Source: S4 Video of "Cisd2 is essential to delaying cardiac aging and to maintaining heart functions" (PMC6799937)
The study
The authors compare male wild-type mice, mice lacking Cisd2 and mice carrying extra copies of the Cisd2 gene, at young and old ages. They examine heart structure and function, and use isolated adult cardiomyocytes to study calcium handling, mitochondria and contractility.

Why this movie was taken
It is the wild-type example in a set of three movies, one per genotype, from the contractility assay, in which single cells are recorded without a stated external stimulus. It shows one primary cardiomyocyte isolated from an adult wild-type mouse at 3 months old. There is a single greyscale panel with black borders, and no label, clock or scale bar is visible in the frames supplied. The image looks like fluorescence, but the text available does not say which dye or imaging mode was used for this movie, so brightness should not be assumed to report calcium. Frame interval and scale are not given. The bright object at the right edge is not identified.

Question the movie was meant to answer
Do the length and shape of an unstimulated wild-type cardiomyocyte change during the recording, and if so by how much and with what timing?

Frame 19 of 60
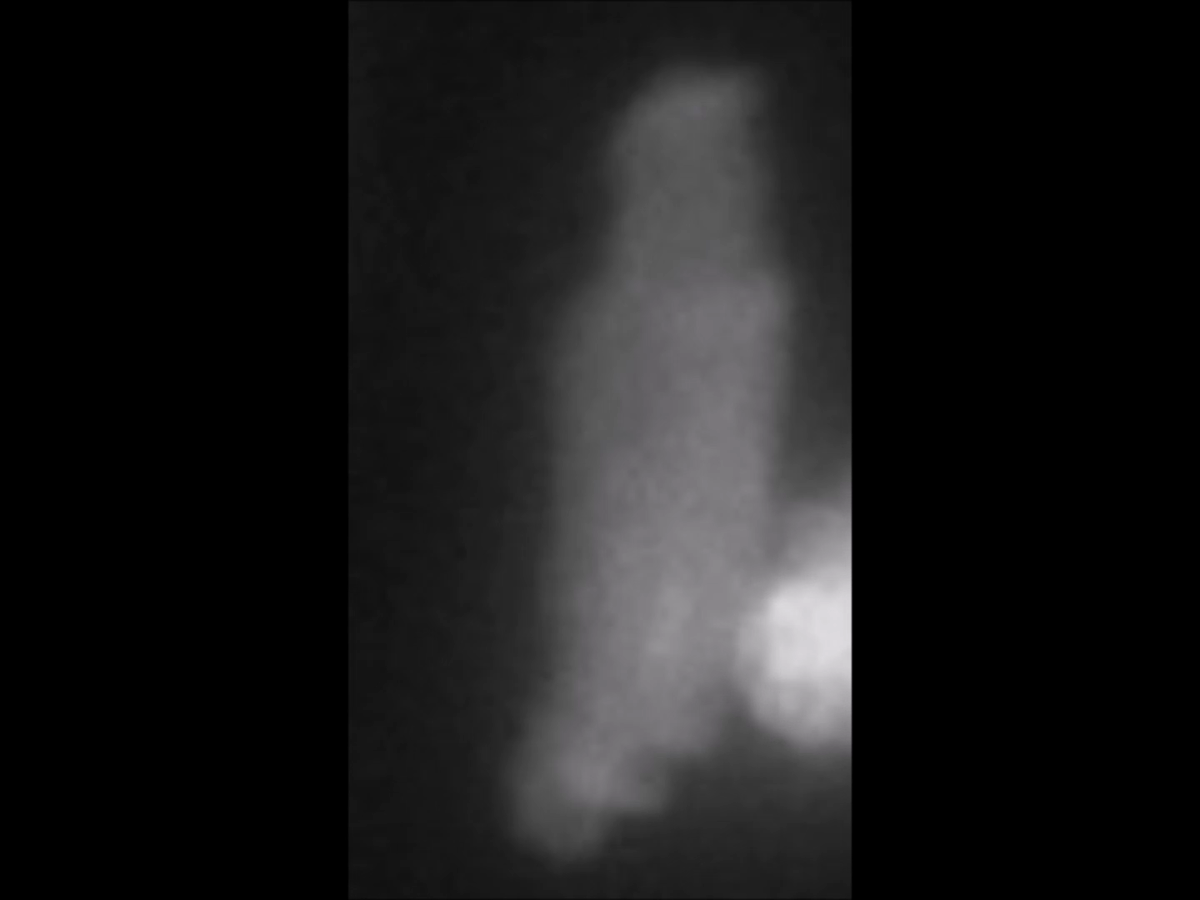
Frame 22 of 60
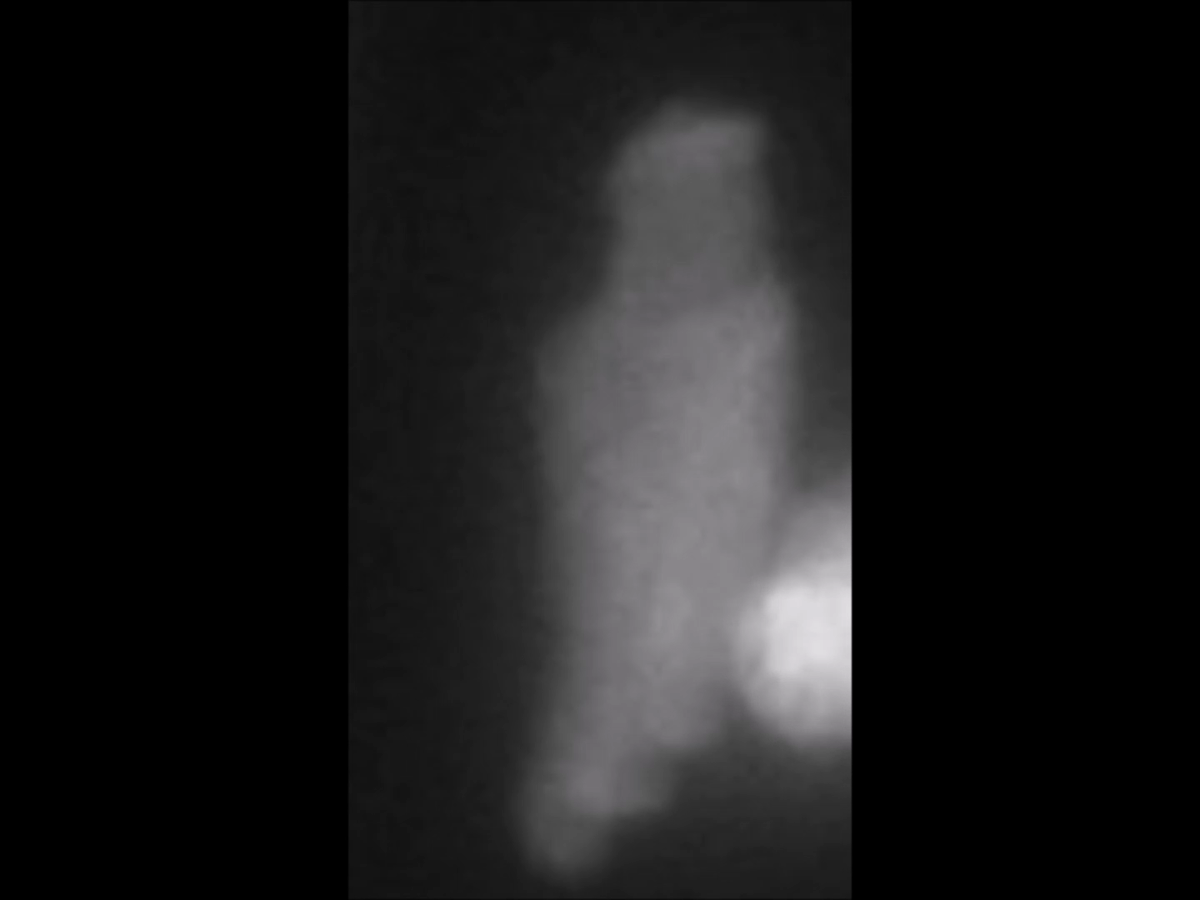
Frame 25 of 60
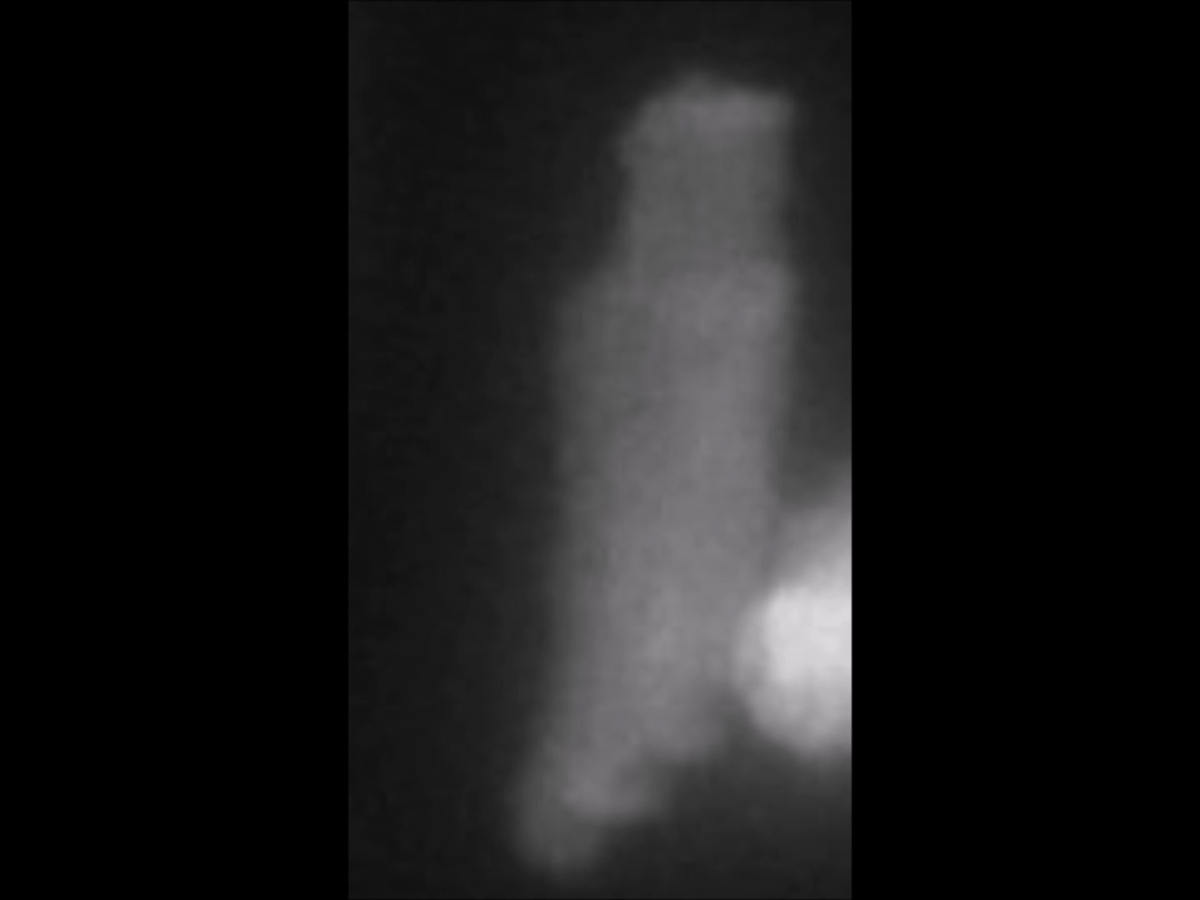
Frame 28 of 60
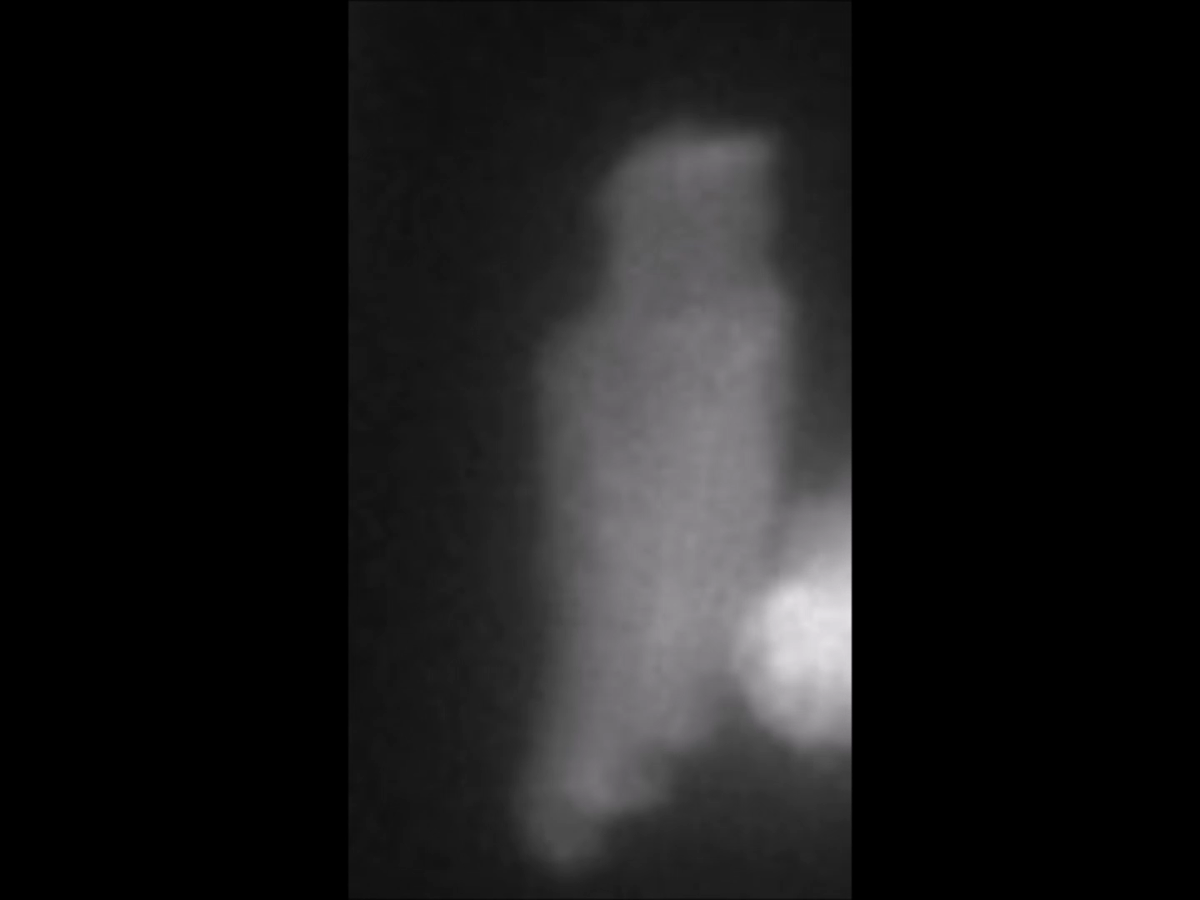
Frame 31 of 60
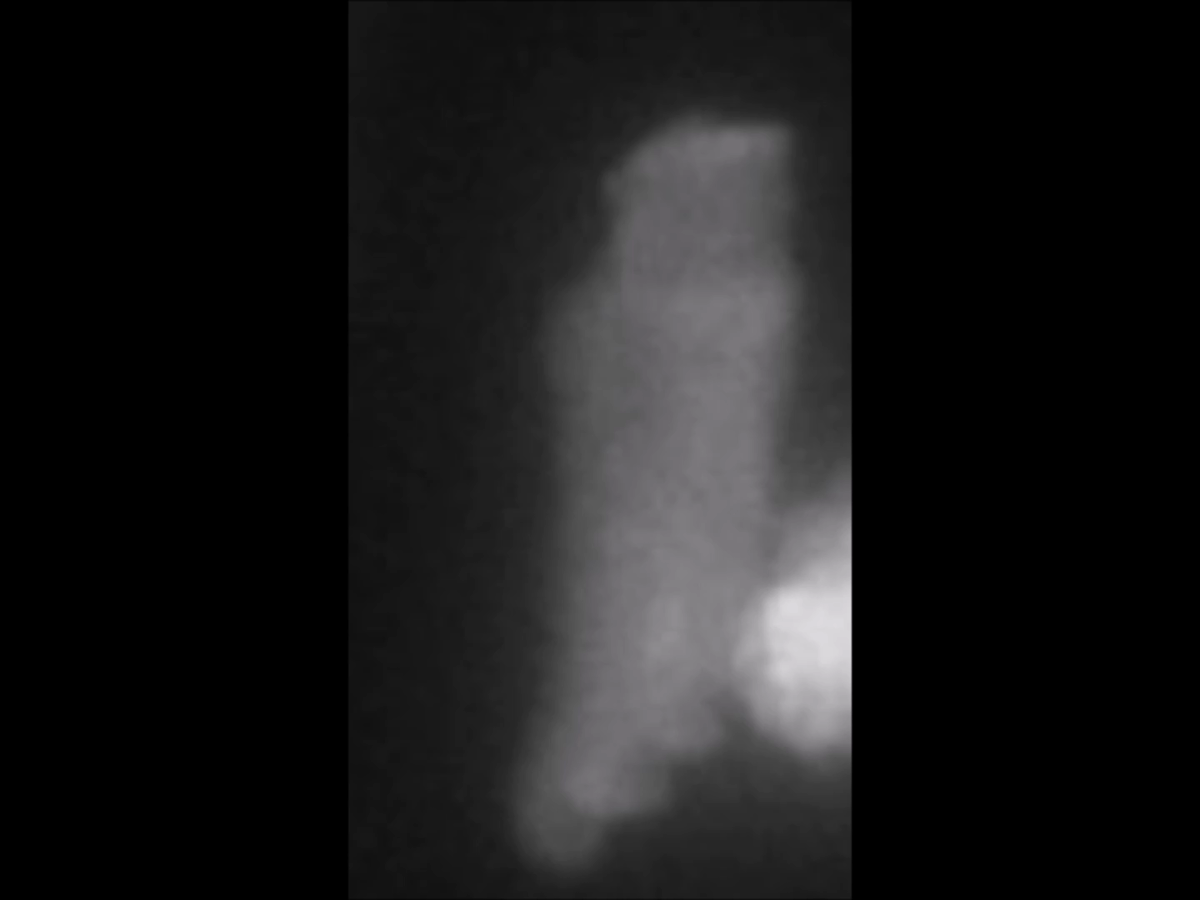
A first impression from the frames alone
The free-end segment shortens and widens in steps and does not recover, while the body keeps cycling. Frames: the segment returns close to its starting shape after the first contraction (frames 7-16). After the second (frames 19-25) it stays shorter, and by frames 40-55 it is stubbier, wider and brighter, while the body still contracts and relaxes. The irreversible change therefore begins around the second contraction rather than drifting evenly from the start. Established: sustained crossbridge activity, from locally raised calcium or from ATP-depleted rigor, can leave myocytes shortened. Inference: a contracture confined to one end may coexist with viable excitation-contraction coupling elsewhere, as a ratchet in which each beat leaves residual shortening. An alternative is that the end was stuck to the dish and held stretched, then came loose around frame 19, when it blurred, and recoiled towards slack length.

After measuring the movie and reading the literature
One end of a beating cell stays shortened
In the one normal heart cell filmed, one end became shorter and thicker over successive images and did not re-lengthen before the clip ended, and the paper's 'contracted' outline of that cell probably includes this lasting change; its cause is untested.

What is untested comes first: why the end stays short. The movie has no calibrated calcium, membrane-leak marker, z-stack or time base, and it ends before recovery can be excluded. The finding concerns one cell.

A heart muscle cell should shorten and then return to its starting length. In this wild-type cell one end stops returning. The 60 frames hold 19 distinct images, each repeated, so beats are undersampled. The narrow end segment is 210-221 pixels long in frames 1 and 7-16. Later, more relaxed images give 191, 165, 162, 151 and 142 pixels, a 36% loss. The fall is not smooth: small re-lengthenings occur, so part is ordinary beating. Measured from the left shoulder, the loss is smaller and noisier.

The segment also widens by 23-31% at half height and brightens by 25%. In relaxed images its total fluorescence is kept within a few percent, so the simplest reading is that the same material is compacted. In several contracted images the total is lower. The distal half shortens first, by about a fifth at frame 25; later the proximal half shortens too. The body ends 6-7% short as well, so the change is concentrated at the end rather than strictly confined to it.

Local contracture fits best, because elastic recoil would need very long starting sarcomeres, which is inference. Loosening from the dish or a folded tip remain real rivals. Neither of the 2 other beating movies shows a comparable loss of whole-cell length; their ends were not measured separately.

The paper does not describe this. Its Fig 4F, however, outlines this cell as 'systolic' with -14%. Frame 55 is the only one of 19 images that reaches the outline's right corner, and its length change is 14.1%. The outline's top fits frame 43 better and its left corner fits poorly, so the match is probable, not certain. For any of the late candidate images, 62-66% of the lost length lies in the shortened segment, and about 58% remains if relaxed frame 40 is taken as baseline. The first sampled contraction was only 4-5%. Fig 4G cannot be judged without per-cell data and measuring rules.

Hypercontracture of injured myocytes is well known; the nearest paper opened shows whole-cell collapse after a toxin. What is left is a partial, end-concentrated form in one untreated cell: a new case of a known kind, useful mainly as a caution to measure diastole and systole within the same beat.

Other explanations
1. Loss of attachment and recoil, about 28%, alone or followed by active shortening. For: peeling could go tip first; the lower end also retracts at frame 19; the free end moves sideways. Against: several increments, and the required starting stretch is large (inference). Untested: attachment was not imaged.
2. Out-of-plane tilt, curl or fold, about 22%. For: a bright band forms at the tip, integrated wide-field light would also be conserved, and fluorescence dips in contracted images. Against: a rigid tilt does not widen the segment at half height by 23-31%, and the edge sharpens. Not excluded without a z-stack.
3. Segment sliding beneath the body, under 5%. An inner edge is visible, but visible fluorescence in relaxed images is kept rather than reduced by a third.
4. Focus, drift, bleaching, splicing or display scaling, under 3%. The bright object keeps its level (192-196). It does shift by up to 8 px vertically, far less than the 79 px change.

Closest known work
Nearest opened: PMC13705572 (selected passages). Same: Fura-2-loaded isolated myocytes show calcium fluctuations, spontaneous contractions and then hypercontracture. Differs: toxin-treated rat cells collapse as a whole, 2-3-fold, to near spheres.
PMC9842683 (selected passages). Same: active, lasting compaction (contraction bands) that needs crossbridges. Differs: permeabilised rat heart.
Not opened, abstract opening only: PMC12325465, hypercontracture review; PMC5509860, myocytes detached from matrix.
Left as new: one untreated cell in which lasting shortening is concentrated at one end, and its probable inclusion in that cell's published shortening value. Seven title and abstract searches found no matching description; this is not proof of absence.

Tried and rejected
Fixed-strip tip detection missed the leaning tip in frame 4, so its segment length (182) and mass were not used; a maximum over x gave tip 71. Left-shoulder lengths were noisy and do not show a comparable fall (212-226 early, 172 at 55, 161-201 in 43-49), so right-shoulder values were preferred and the size of the loss depends on that choice. Sliding under the body was suggested by an inner edge but argued against by a check. Whole-cell extent in S5 and S6 detects their reversible beats, so it can see changes of this size. A brightness jump in S6 near frame 121 prevents comparison of its areas.

